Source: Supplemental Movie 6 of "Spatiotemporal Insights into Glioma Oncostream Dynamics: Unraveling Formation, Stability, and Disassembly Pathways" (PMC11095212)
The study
The authors grow GFP+ NPA cells, from a genetically engineered mouse glioma (NRAS, shP53, shATRX), on laminin-coated glass-bottom dishes as a model of oncostreams, which are bundles of aligned spindle-like cells. They film the cells by confocal time-lapse under different densities and drugs and analyse cell shape, movement and alignment.

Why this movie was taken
It is part of the tests of cytoskeleton-targeting drugs. Cells were seeded at 2 × 10^5 and left 36 h to self-organise, then given 5 µM cytochalasin D, a cell-permeable blocker of actin polymerization, at a dose below the measured IC50 (15.43 µM). Green is GFP in the glioma cells; there is no separate actin or nuclear marker. Single panel, 20X lens, field about 425 × 425 µm (0.415 µm per pixel at 1024 × 1024). One frame every 1.5 min for about 1 h after treatment; no clock or scale bar is visible in the frames seen.

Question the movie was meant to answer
Does blocking actin polymerization affect the shape, arrangement or movement of the cells within an hour, and if so how?

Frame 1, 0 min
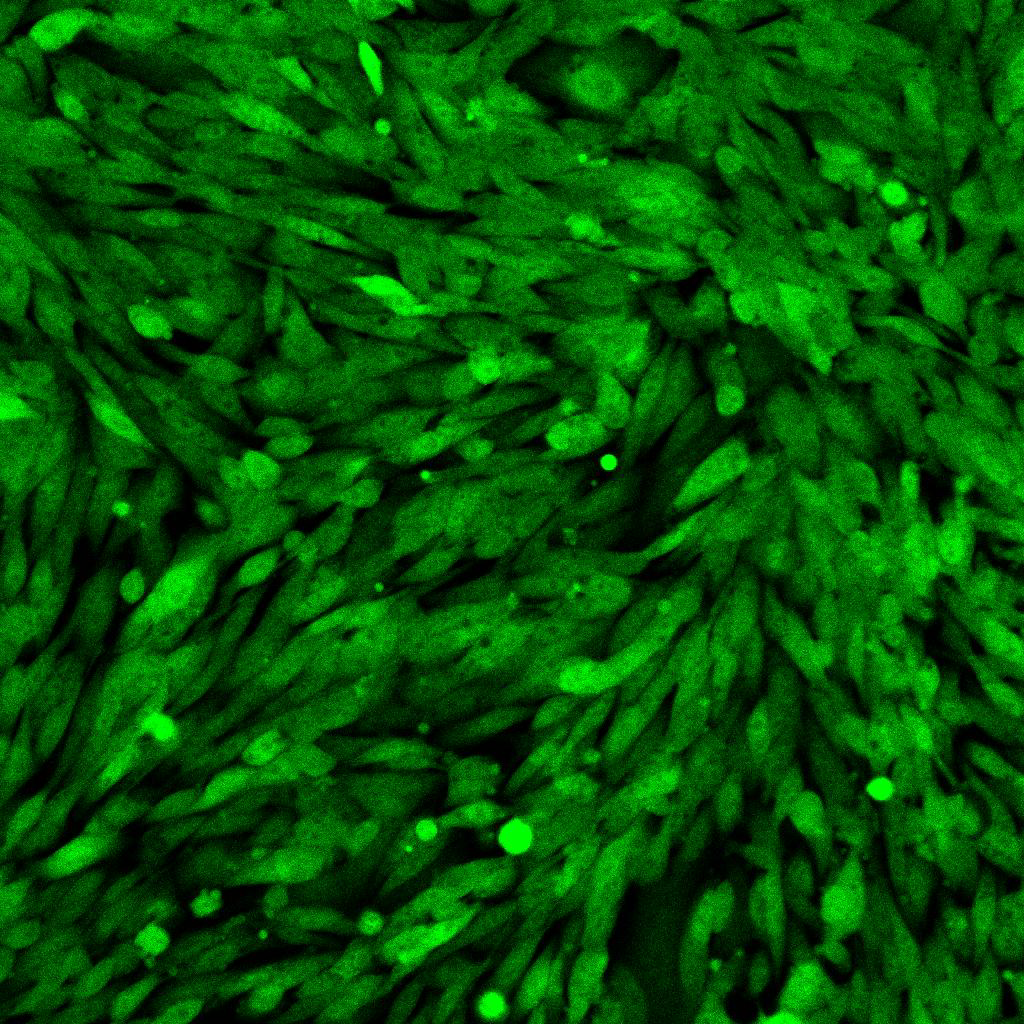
These mouse glioma cells have packed themselves into a near-confluent sheet of oncostream-like bundles, in which elongated neighbours share a common axis. Cytosolic GFP fills each cell and so reports its outline, but not its actin. Most cells are spindles lying side by side with tapered ends and only slit-like gaps between them. Bundles differ in direction: those in the upper left and those in the lower half run at an angle to each other, bending where they meet, while cells toward the upper right are more polygonal and less ordered. This patchwork resembles the nematic order that crowded, elongated cells form in other cultures. A few small, intensely GFP-bright round bodies are probably dying, detached or dividing cells, and one broad, spread cell sits in its own clearing.

In migrating cells generally, actin polymerization pushes out protrusions, while actomyosin tension, coupled to laminin through integrins, pulls the body along and helps maintain spindle shape. Cytochalasin D caps filament barbed ends, so it should stall protrusion and weaken the cortex; microtubules and crowding could still hold cells elongated. The drug is already present, yet no general rounding or arborized collapse is visible. Motility cannot be judged from one frame.

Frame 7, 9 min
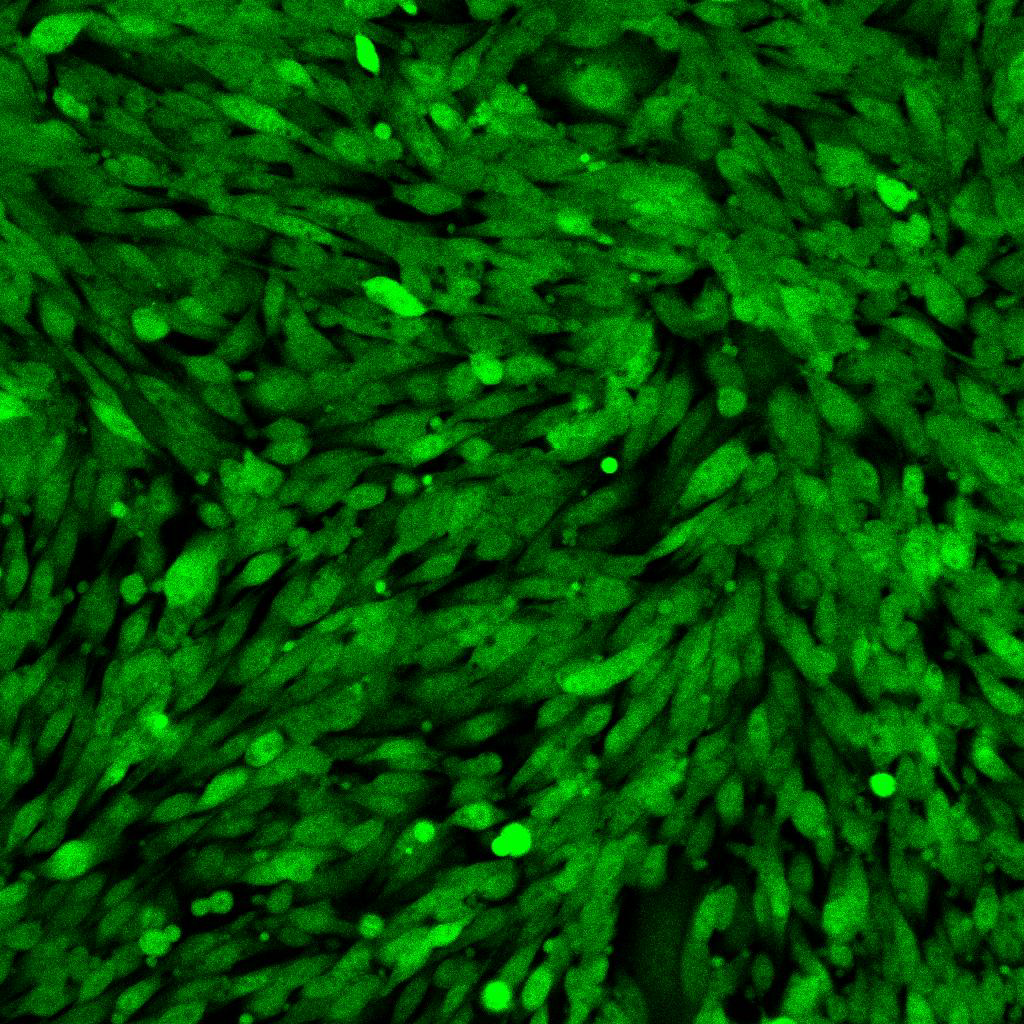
The cells are losing their stretched shape while staying in place, the first visible response consistent with the drug. Over these minutes many spindles shorten and thicken into lens- or bean-shaped bodies. From about 4 min dark gaps open between neighbours, more clearly in the left and upper-left bundles and in the lower centre than in the lower-left bundle, although space between cells still grows only from about 13% to 15% of the field. One GFP-bright spindle in the upper left draws in both tapered ends, shortening from about 35 to 28 µm, and becomes a plump oval. Small round knobs also appear at many cell edges within the first few minutes. One bright round cell has a side lobe by 3 min that persists, more like a bleb than a division because the lobes are unequal.

Probably, tension is still acting on an actin network that can no longer rebuild: cell edges retract, and pressure pushes membrane out where the cortex is weak. A focus shift could mimic some narrowing, but not easily the new knobs. The bundles keep their orientations and most recognisable cells hardly move, so shape is changing before alignment.

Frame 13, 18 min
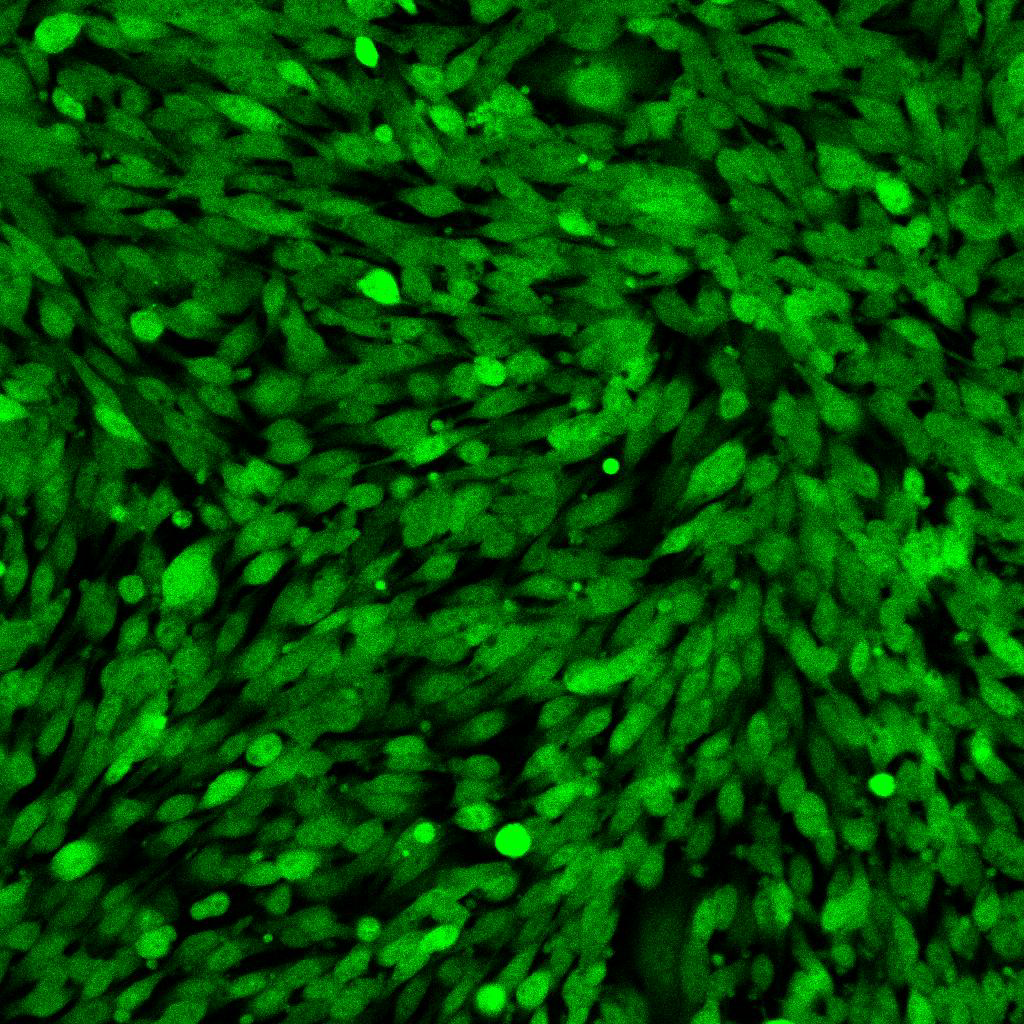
The sheet is still contracting cell by cell, and the rounding now reaches bundles that were tightly packed at 9 min. In the upper-left and central bundles, flattened cells with blurred borders become distinct ovals separated by dark slits. The GFP-bright spindle in the upper left steadily shortens from about 28 to 19 µm. Its lower-right tip draws in while the opposite end stays nearly fixed, so this is one-sided retraction rather than migration, probably because adhesions fail at one end first.

Side lobes are also being taken back. The bright round cell in the lower centre absorbs its lobe by about 15–16 min, supporting a bleb over a division, and a nearby two-lobed body merges into a single bean. Reabsorption could mean that some cortical contractility remains, but pressure equalising between lobes would look the same; in fibroblasts and osteosarcoma cells, 1 µM of this drug already dismantled actin and phospho-myosin structures in most cells within 30 min (PMC12386929).

Cell positions and bundle axes barely change: neighbours lose contact and elongation, but the inherited alignment persists.

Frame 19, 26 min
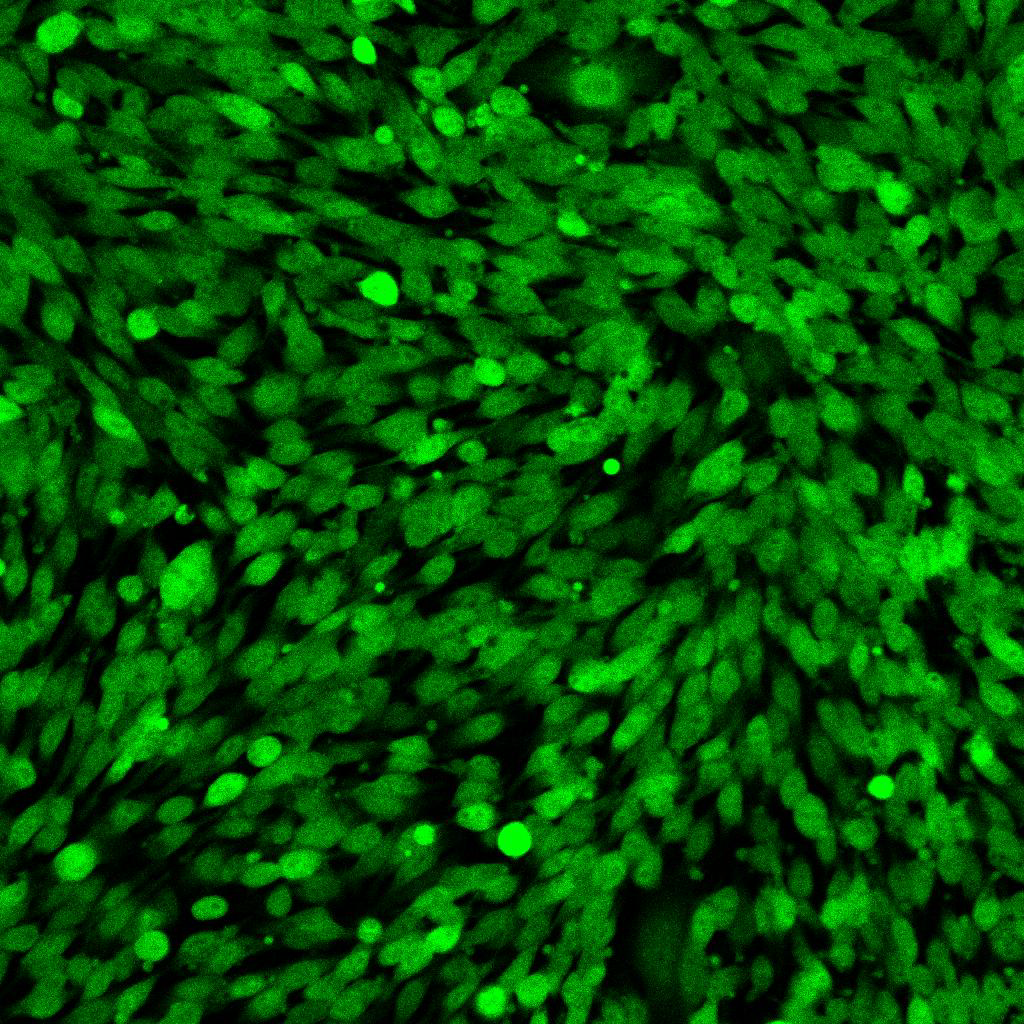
The glioma cells are still rounding up, with less change of outline than before, and many are now smoothing their outlines more than pulling in long tips. The GFP-bright former spindle in the upper left loses the last of its lower-right point but shortens far less than before, from about 19 to 17 µm. The small two-lobed body in the lower left fills in its waist to become one oval, and an irregular cell just below it takes back a side lobe and becomes nearly circular. Near the broad spread cell, a ragged, granular patch resolves into a smooth oval beside small fragments.

Probably, many edges that could detach have already done so, and surface is now being minimised. Remaining cortical tension could do this, but so could membrane tension on cells with little actin left; GFP cannot show actin directly.

Gaps keep opening almost as fast as before, from about 19% to 22% of the field and most of all in the lower-left bundle, yet the fan of cells right of centre keeps its packing and axes, and recognisable cells shift only slightly. Directed migration is not evident; remaining adhesions, crowding or microtubules could preserve the alignment.

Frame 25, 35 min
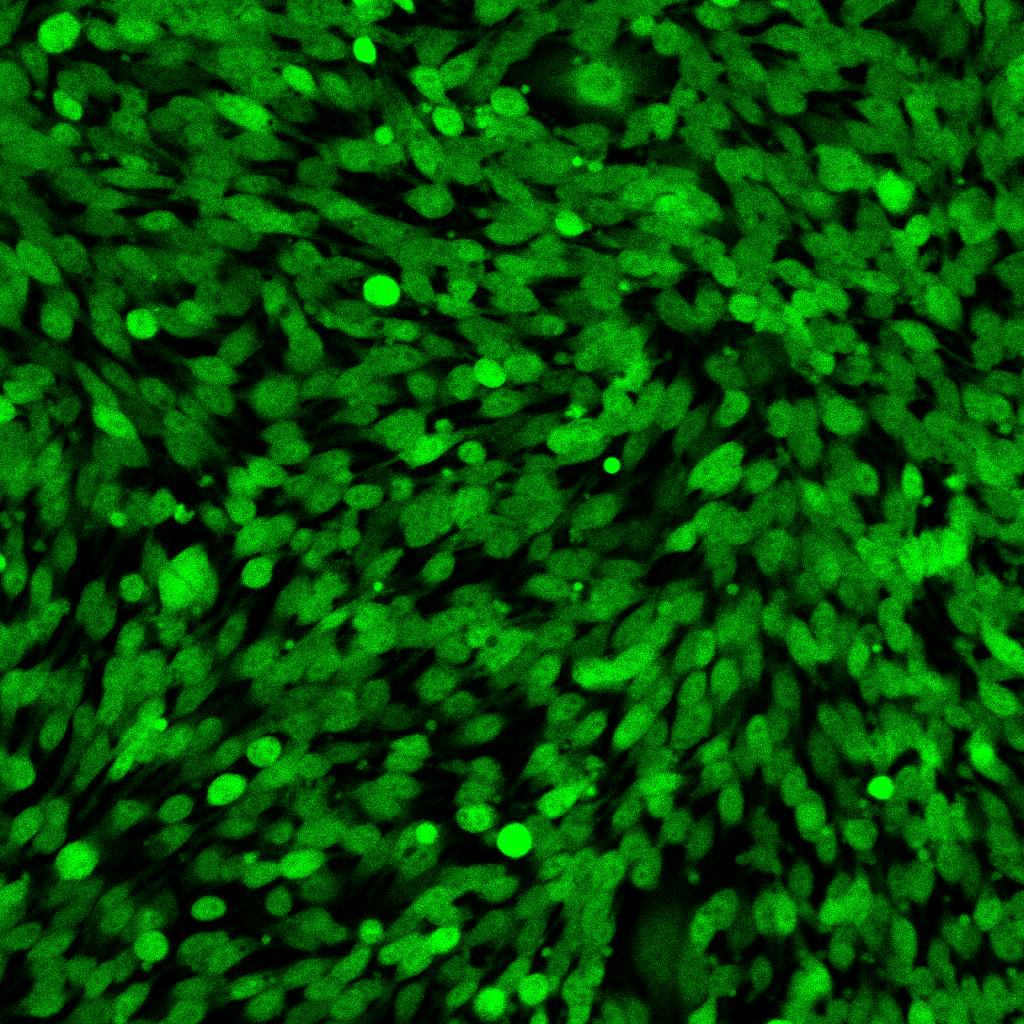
The glioma cells are still losing their remaining pointed ends, but now in scattered cells rather than across whole bundles. A very GFP-bright cell in the upper left, probably the former spindle followed earlier, draws in its last point and is nearly circular by about 32–35 min. Beside the large bright cell on the left, a tilted oval pulls in its upper-right end and becomes rounder, so its centre shifts about 3 µm; that is one-sided retraction, not evidence of migration. The likely process is unchanged: residual cortical tension rounds each cell once its last adhered tip lets go.

Small GFP-excluding spots become clearer in a cell cluster near the centre and beside a bright round body below it. They could be vacuoles or gaps between shrinking edges; GFP cannot separate these.

Most other cells keep their places, and the bundles keep their axes, including many cells that are still elongated. The response is therefore uneven, and local alignment outlasts much of the shape loss, with no new directed protrusions evident.

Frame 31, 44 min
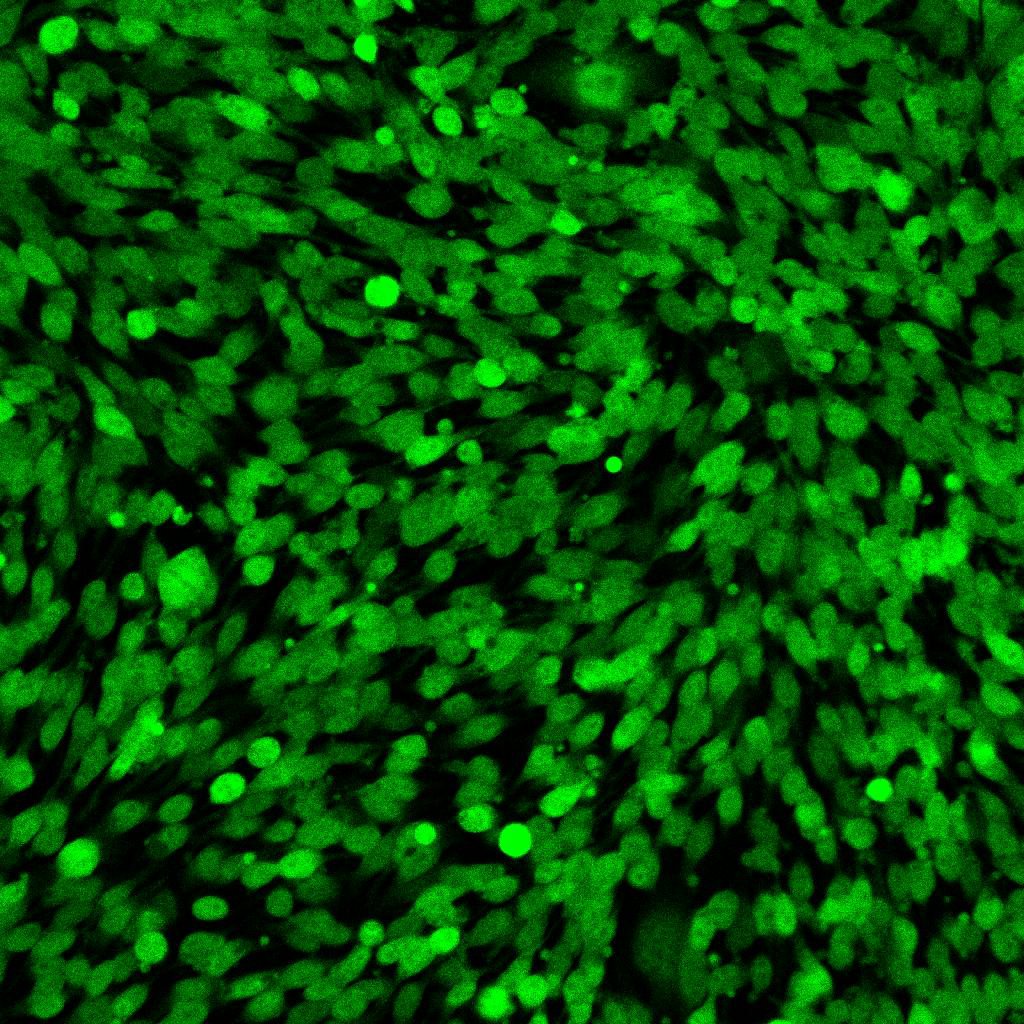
The glioma cells continue to contract in place, slowly but across the whole sheet. Space between cells widens from about 23.5% to 25% of the field, by similar small amounts in every bundle; in the lower centre, ovals that were partly merged with their neighbours stand further apart. The very GFP-bright cell in the upper left, which was still slightly oval at 35 min, becomes nearly circular, and a narrow cell left of centre grows plumper. Possibly, residual cortical tension, or passive recoil, is still drawing in edges that weakened actin can no longer re-extend, though some fading of thin processes could reflect a small focus change.

The GFP-excluding spots in the central cluster become less distinct, while a dark slit persists in the cell beside the bright round body below. This does not settle whether they are vacuoles or gaps between cells.

Neighbours keep their order and the fan right of centre keeps its axes. With no clear new protrusions or directed displacement, shape loss still outpaces any loss of alignment, and many cells remain elongated.

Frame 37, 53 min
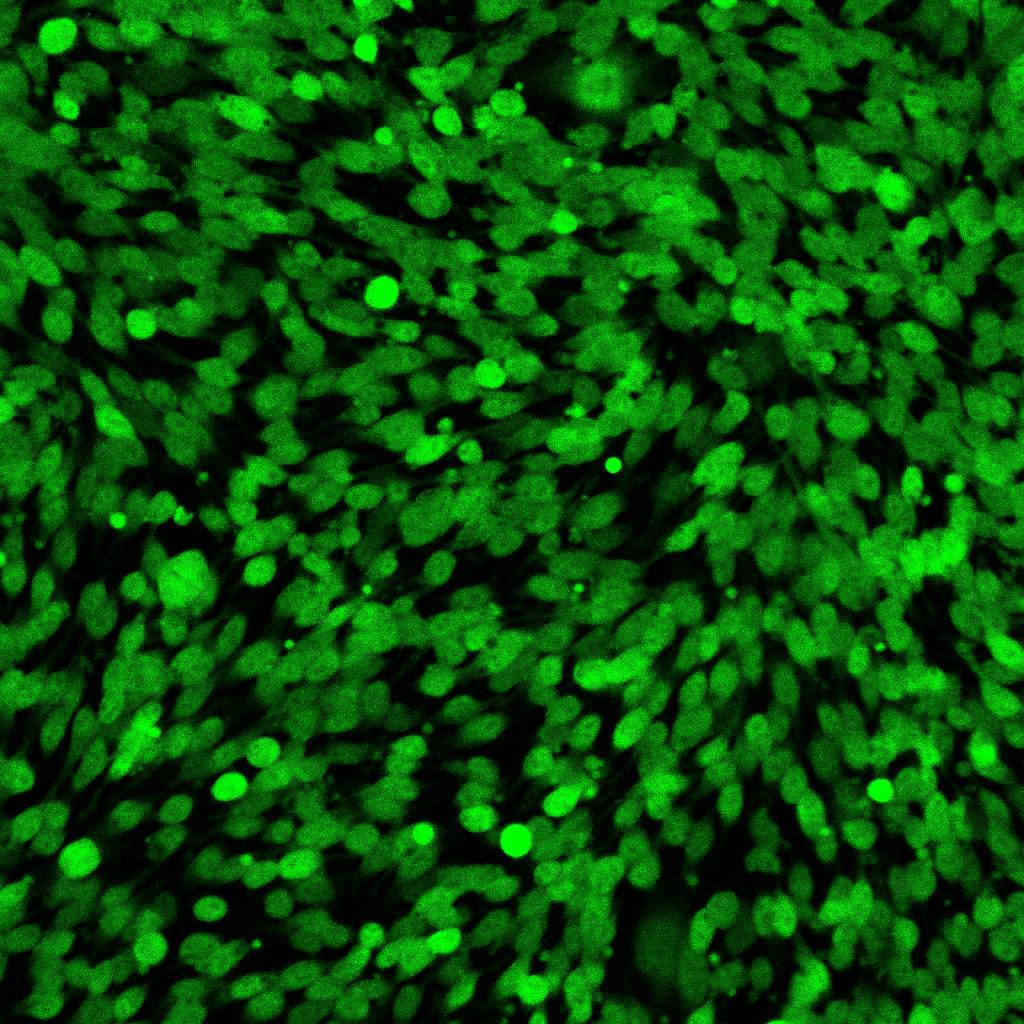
The glioma cells are still contracting in place at a slow, fairly steady pace rather than stopping. Space between cells widens from about 25% to 27% of the field, as much as in the previous nine minutes, while most cells keep their place. Single cells show it unevenly: above the centre, a GFP-bright cell blunts its corners but stays slightly angular (length to width about 1.4 to 1.25), while a tilted oval in the upper left turns plumper (about 1.6 to 1.35) without leaving its neighbours. Possibly, residual cortical tension or passive recoil is drawing in weakly held edges, while adhesions, crowding or microtubules keep other cells elongated.

At the bottom edge, one of two neighbouring bright round cells vanishes within a single 1.5 min interval, between 51 and 53 min, leaving only two small round bodies. Its neighbour stays sharp and bright, so it more likely detached or burst than drifted out of focus. Rounding reduces substrate contact, which favours detachment, but GFP loss alone does not show death.

The fan right of centre and the lower-left bundles keep their axes, with no clear directed movement. Over nearly an hour, then, cell shape and contact have changed far more than bundle direction, as expected if actin maintains the spindle form but inherited order outlasts it. Without an untreated comparison here, the drug's effect on motility remains an inference.

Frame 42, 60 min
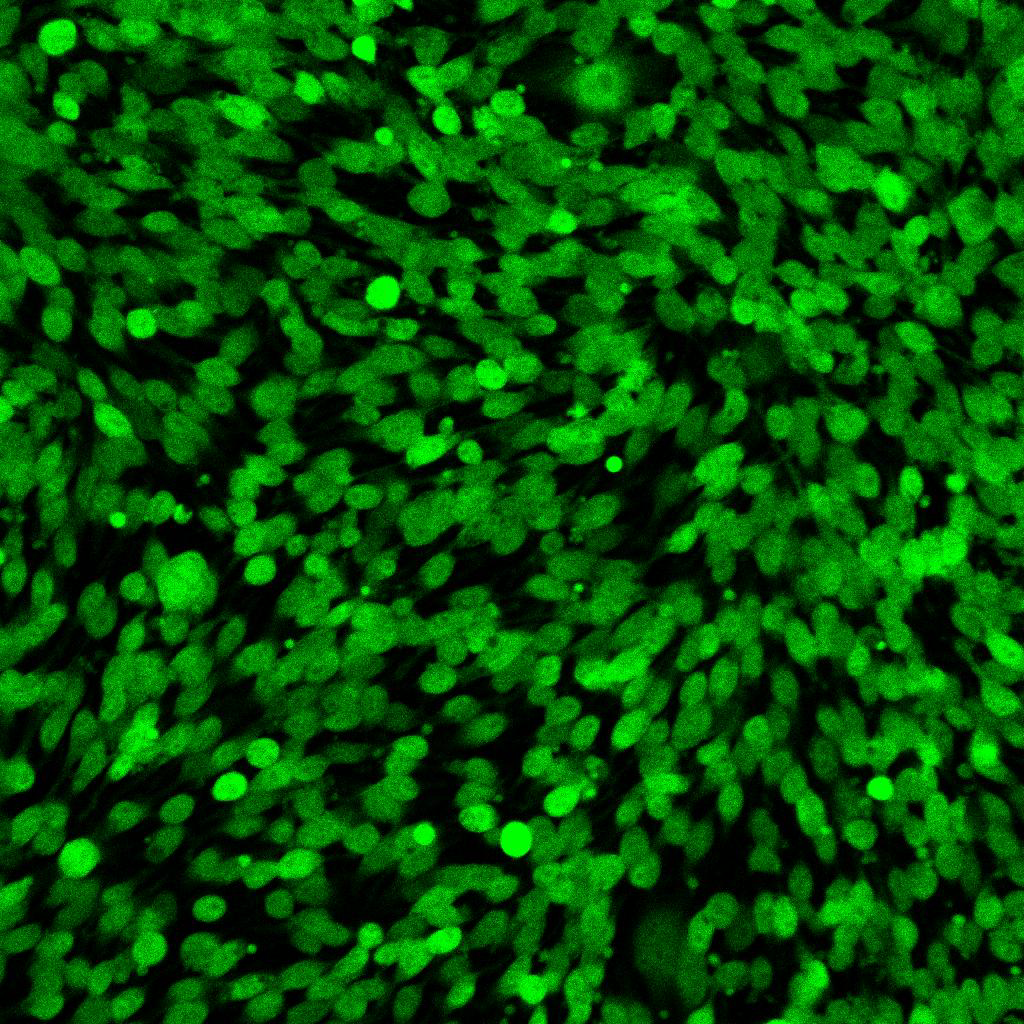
The glioma cells have slowed to their least change so far but have not quite stopped: over these last minutes most recognisable cells keep their position and outline, while space between cells still creeps from about 27% to 28% of the field. A small cell just right of the large bright cell on the left becomes rounder and more distinct from its neighbours, and the tilted oval in the upper left plumps a little further, probably by the same slow retraction seen earlier. In the cluster just below the centre, a small round GFP-excluding spot has kept its place and contrast since the first frame, so it is neither noise nor a gap opened by the shrinkage; a vacuole is likelier.

The fan and the lower-left bundles keep their axes, with no evident new protrusions or directed displacement. Within the hour, then, cells shortened, rounded and separated fastest in the first half, then ever more slowly. Bundle directions survived to within a few degrees, but local alignment became more than a third less sharp as the cells lost their length. The slowing fits remaining tension meeting resistance from surviving adhesions, microtubules or crowding, but GFP cannot show how much actin is left. One hour is too short to show whether alignment can last without actin turnover, and blocked migration still needs an untreated comparison.

